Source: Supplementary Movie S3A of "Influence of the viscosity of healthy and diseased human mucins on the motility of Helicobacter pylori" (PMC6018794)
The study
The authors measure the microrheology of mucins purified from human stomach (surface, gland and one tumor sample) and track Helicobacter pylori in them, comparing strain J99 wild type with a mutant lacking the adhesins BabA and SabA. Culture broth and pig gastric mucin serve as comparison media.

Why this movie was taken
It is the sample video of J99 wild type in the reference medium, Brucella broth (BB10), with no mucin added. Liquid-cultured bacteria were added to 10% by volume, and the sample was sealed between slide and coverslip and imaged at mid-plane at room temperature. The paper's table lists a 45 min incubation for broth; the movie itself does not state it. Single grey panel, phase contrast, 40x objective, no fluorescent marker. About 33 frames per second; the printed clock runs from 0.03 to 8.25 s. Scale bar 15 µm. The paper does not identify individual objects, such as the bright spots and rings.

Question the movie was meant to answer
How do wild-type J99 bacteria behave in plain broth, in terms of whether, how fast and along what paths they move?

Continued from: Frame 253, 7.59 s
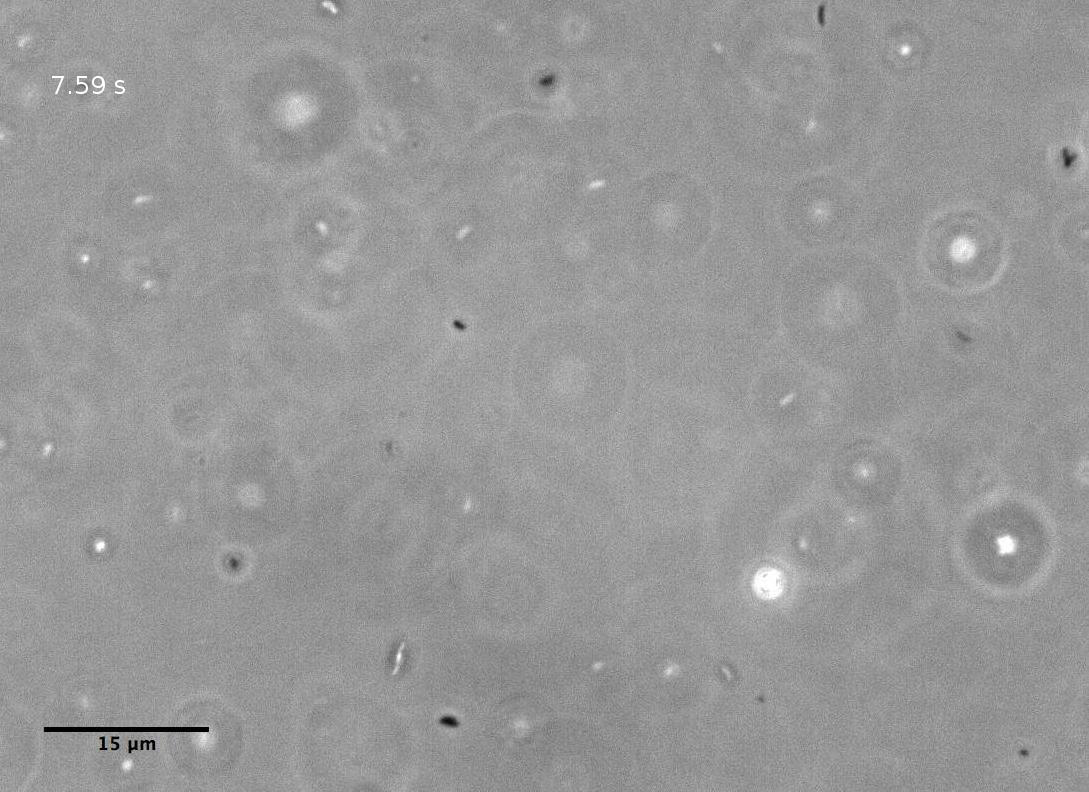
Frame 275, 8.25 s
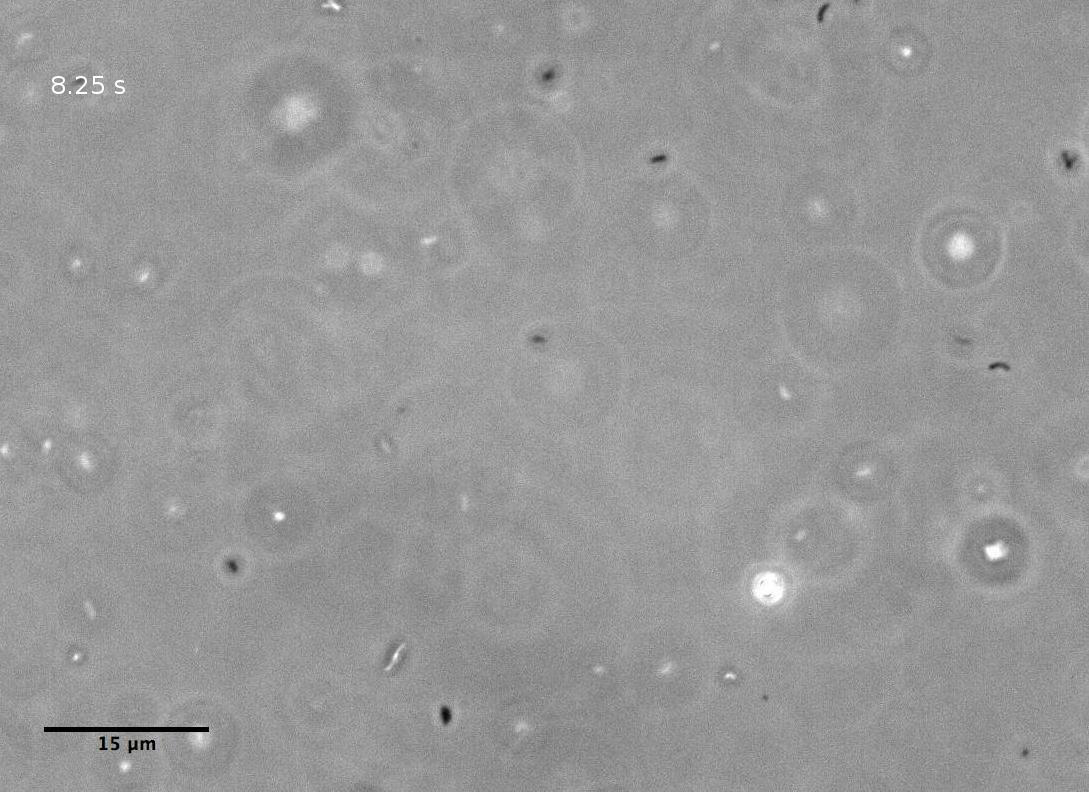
The runner near the top completes its second reversal. After the stall seen at 7.44 s it does not just rock back. It swims roughly opposite to its former heading for about 12 µm, at about 19 µm/s, turning from bright to dark before reaching the top edge. Its three legs, up, down and up again, were all at 18–20 µm/s, as expected if the motors switched direction and recovered similar thrust each time. Unlike the reversal at 6.78 s, this one took about a quarter of a second and left the path some 20–25° off, so some reorientation accompanied it.

Others make steady runs at graded speeds: a curved cell entering at right swims at about 19 µm/s, the lower-left riser at 11–12 µm/s, and one near mid-field at 9 µm/s while passing from bright through a faint ring to dark. The dark cell left of mid-field slows from 14 to about 11 µm/s and pales, probably because it pitches out of plane. Nearly stationary cells persist among them; the dark one near the bottom swings nearly upright with under 1 µm of travel, probably by Brownian rotation or tilt.

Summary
Wild-type J99 swims as single cells in thin broth. Known from other work: rotary motors turn a polar flagellar bundle while the body counter-rotates, and runs are broken by reversals [PMC10058440]. Flagella are unseen here, but outline changes without travel (1.14–1.17 s) are consistent with body rolling or tilting.

From the start, runners heading different ways made long, gently curved runs, many at 16–23 µm/s, while non-propelled bodies shared a drift of about 0.5 µm/s. Other cells swam at 5–14 µm/s, and many mostly drifted and turned, probably by Brownian rotation. Cells crossed the focal plane, changing among ring, bright spot and dark rod (6.45–6.93 s). Several runs were interrupted. A curved cell backed up at about 1.5 s. A runner below the refractile body stopped near 2.6 s, restarted, then reversed at 3.36 s and retraced its path. A mid-field runner stalled at 5.2 s and crept back. A runner near the top reversed at 6.78 s and again near 7.5 s. Close encounters (1.86–2.79, 2.79–3.36, 5.76–5.91 s) ended without lasting adhesion.

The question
The movie answers it well in kind, partly in numbers. Whether they move: a minority of visible objects clearly self-propel in differing directions, and the rest barely translate. How fast: followed swimmers ranged from about 4–5 to 23 µm/s. The study's supplementary table gives a mean of 7.7 and a median of 4.8 µm/s for this strain in broth, so the runners that catch the eye are the fast tail; depth travel also makes in-plane values underestimates. Paths are smooth, straight or gently bent over 10–20 µm, broken by pauses and near-180° reversals. Cells leave the field or focus too soon for a reversal frequency. The companion broth movie of the adhesin mutant also contains runners in the low 20s µm/s, so BabA and SabA are not needed for fast swimming; one movie each cannot show a smaller effect.

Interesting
Individual speeds look stable but differ between cells: the bent cell held about 5 µm/s on one line for 4.6 s, straight past a drifting cell, while others held about 14 or 20. Flagellar number, motor torque or body shape could set this. Moderately sure; three-dimensional tracking followed by flagellar staining of the same cells would test it.

The reversers differ. The one near the top swam all three legs at 18–20 µm/s, whereas the curved cell went from about 10 to 5 and the mid-field cell from 16 to under 4. In other work pushers swim on average about 1.5 times faster than pullers [PMC7834020]; equal legs would be an outlier, or hidden depth travel. I am confident of the reversals, unsure of the ratios. Fast imaging of labelled flagella, with chemotaxis mutants, would test it.

Two fast runners stopped or turned back within about 1–2 µm of a near-stationary cell (2.6, 6.78 s), while many others passed such cells freely. Chance is likely, but contact-triggered switching could be tested with many more encounters.

The dark cell at the right edge is a V from about 1.9 s on, drifting without clear propulsion; earlier the edge cuts it off, so its apparent single rod is no evidence of change. It may be two joined daughters, a bent cell or two adhering cells. Membrane dye and longer time-lapse would distinguish these.

